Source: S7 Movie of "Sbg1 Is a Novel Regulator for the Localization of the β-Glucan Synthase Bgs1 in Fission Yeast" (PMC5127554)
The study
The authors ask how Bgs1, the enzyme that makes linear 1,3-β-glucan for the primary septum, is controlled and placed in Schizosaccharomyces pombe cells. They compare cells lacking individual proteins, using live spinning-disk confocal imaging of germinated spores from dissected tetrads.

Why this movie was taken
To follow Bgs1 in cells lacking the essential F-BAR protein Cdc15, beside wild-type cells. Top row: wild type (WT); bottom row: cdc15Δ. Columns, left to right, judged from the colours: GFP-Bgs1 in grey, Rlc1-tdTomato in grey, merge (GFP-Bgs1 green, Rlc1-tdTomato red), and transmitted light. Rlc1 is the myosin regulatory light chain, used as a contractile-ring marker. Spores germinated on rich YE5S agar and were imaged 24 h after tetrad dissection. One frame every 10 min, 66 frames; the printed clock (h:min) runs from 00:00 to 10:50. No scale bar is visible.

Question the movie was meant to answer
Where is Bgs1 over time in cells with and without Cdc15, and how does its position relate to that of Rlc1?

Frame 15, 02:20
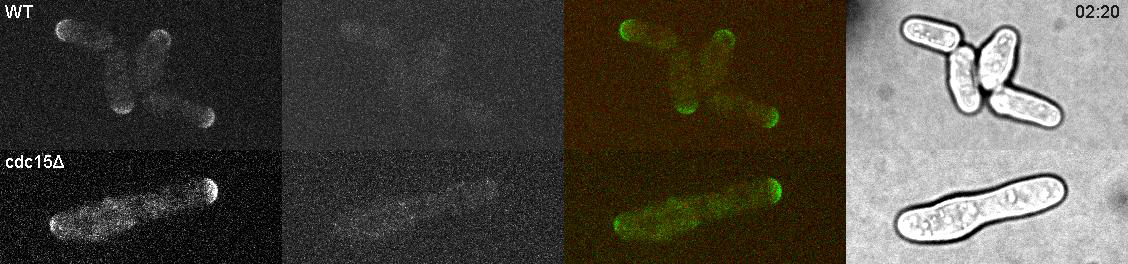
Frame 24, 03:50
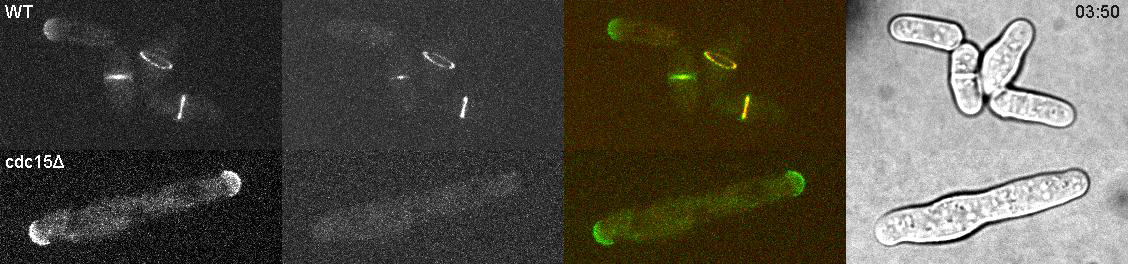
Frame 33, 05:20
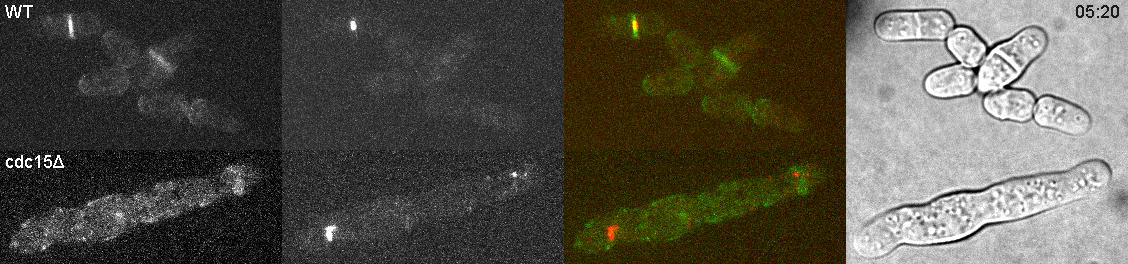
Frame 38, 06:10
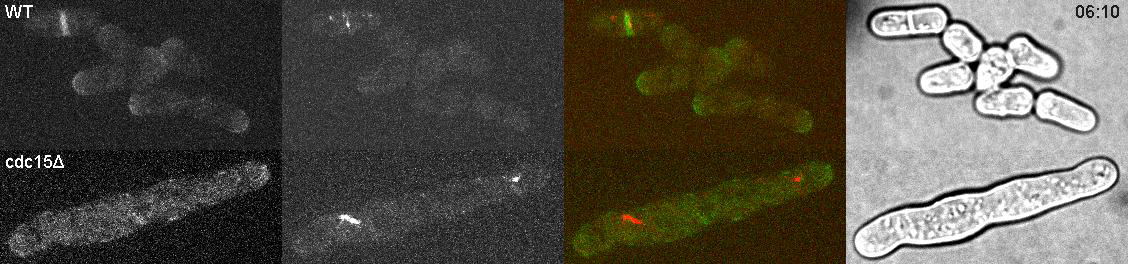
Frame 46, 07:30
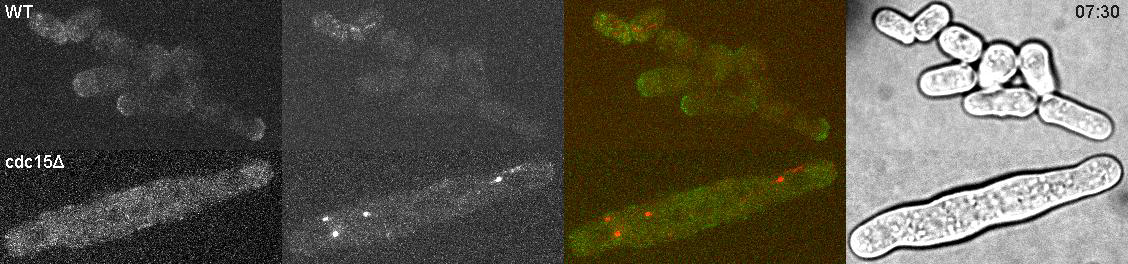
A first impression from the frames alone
Bgs1-capped growth and myosin clustering exclude each other in a cell that never divides. Seen: the cell barely lengthens while Rlc1 clusters (00:00 to about 02:10), lengthens quickly while Bgs1 caps both tips and Rlc1 is mostly diffuse (02:20 to 04:30), then nearly stops when clusters return and the caps vanish by 04:50. Established knowledge: fission yeast switches between tip growth and cytokinesis, and septation signalling can oppose polarity programmes. Inference: this two-state switch continues without a ring or septum, so completing cytokinesis is not needed to reset it at least once.

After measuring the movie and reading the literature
Tip growth alternates with myosin clustering without division
One yeast cell lacking the ring protein Cdc15 went from clustered myosin to two and a half hours of rapid lengthening at Bgs1-capped tips without dividing, then back to clustered myosin, when it hardly lengthened but grew fatter until it burst.

No marker of nuclei, spindle poles or septation signalling (SIN) is in this movie, and there is only one cdc15Δ cell. Cause therefore cannot be tested; timing can.

Fission yeast lengthen at their tips in interphase and build wall at the middle when dividing. For about two hours this cell carries Rlc1 clusters, has no strong Bgs1 caps and lengthens about 4 px/h (three usable frames). From 02:20 clusters fade, both tips gain Bgs1 caps and lengthening averages 35 px/h. At 04:30 two Rlc1 arrays appear; by 04:50 caps are gone and lengthening falls to 7 px/h until collapse at 08:00. Caps vanish in one interval in good focus, with no repeated frames.

Several measurements weaken 'mutual exclusion'. Caps and strong strands coexist at frames 28-29 while the cell extends. In frames 15-20 Rlc1 contrast still overlaps the clustered-phase minimum, and fast elongation lags the caps. Growth does not stop: the body widens by 5-13 px at seven positions, and estimated volume rises 13.6%/h against 17.5%/h before. Chiefly the direction of growth changes.

The return to caps is seen in one of three clustered cdc15Δ episodes available: this cell's first, but not its last before lysis, nor the Fig 6A cell over 250 min. In sbg1Δ, one of three movies has a lobe with the full timing, 2.6, 22 and 3.3 px/h, without visible Bgs1 caps. S6's upper lobe extends with a ring and slows before Rlc1 returns; S2's bulge enlarges with rings present; S3 never leaves the ring state.

The best explanation is the normal cell-cycle alternation continuing without division, with SIN suppressing polarity. That is inference. Stress may prolong the last phase, since late WT cells also lose caps and grow poorly.

The source paper states that Bgs1 leaves tips after the Rlc1 ring forms, and Fig 6B appears to show this cell; S6 Fig adds no time course. I found no growth rate, return to caps or widening in what I read. The nearest paper opened, a review, describes cdc15-140 cells with forced SIN activity that stop elongating and increase in diameter, and long multinucleate SIN mutants. What remains is small: one cdc15Δ cell seen switching both ways spontaneously, with the change in growth direction measured.

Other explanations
(1) Stress, phototoxicity or approaching lysis causes the last phase to persist (about 30%; not its onset). For: lysis at 08:00; late WT cells also lose caps without any ring and barely grow, and one WT septum persists from about 05:20 to 07:20. Against: onset follows Rlc1 strand assembly within 20 min, and other WT cells keep caps and elongate from 05:30 to 07:30. WT growth was judged by eye, not measured.
(2) Bgs1 at tips drives the switch (about 10%). For: Bgs1 acts in polarity with Tea1-Tea4. Against: S6 sbg1Δ tips extend with no visible Bgs1 cap; GFP may miss low levels.
(3) Myosin clusters compete with tips for actin or vesicles (about 10%). For: timing, and Bgs1 joining clusters at frames 30-31. Against: coexistence and extension at frames 28-29. Not excluded.
(4) Focus, bleaching or display scaling (under 3%): rejected for the cap and length changes.

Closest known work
Nearest opened: PMC3224761 (passages; review of Ray et al. 2010, original not openable). SIN inhibits MOR and interphase polarity; cdc16-116 cdc15-140 cells arrest elongation and increase in diameter without septa; SIN mutants become long and multinucleate. Same change of growth mode; differs in that SIN was forced on, whereas here one cdc15Δ cell switches spontaneously in both directions. Left as new: that spontaneous time course, with growth direction measured, in 1 cell.
PMC5127554 (source, opened): same loss of tip Bgs1 after Rlc1 assembly; no growth measurement or reset.
PMC8221806 (passages): volume growth slows in mitosis/cytokinesis and cdc16 arrest; not cdc15Δ. Our late volume growth slows little.
PMC3475658 (passages): late-cytokinesis defects impair new-end growth; those cells divide.
PMC11326927 (passages): Bgs1 acts in polarity with Tea1-Tea4 and returns first to poles after cytokinesis; no cdc15Δ cycle.
PMC2213707 (passages): Nuc2 inhibits SIN after cytokinesis, a possible reset, untested here.
PMC9904764 (abstract only): polarity kinases antagonise ring assembly through Cdc15.

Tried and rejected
First transmitted-light segmentation filled the panel, discarded; the second fails on poorly focused frames, which were left out, leaving only 3 usable frames before frame 15. Fluorescence-mask area was not used for widening because its threshold changes with caps; dark-edge widths were used. The automatic S6 lower-tip trace hit the panel edge (constant 306), so GFP-mask positions were used; the GFP-mask upper position was spoiled by the printed label, so the transmitted-light trace was used there. Frame repeats, defocus and bleaching were rejected as causes of cap loss. Ray et al. 2010 could not be opened (the id tried was not in the collection; the title search did not return it). Movies S1, S4 and S5 were not opened. WT growth rates and S6 widths were not measured.

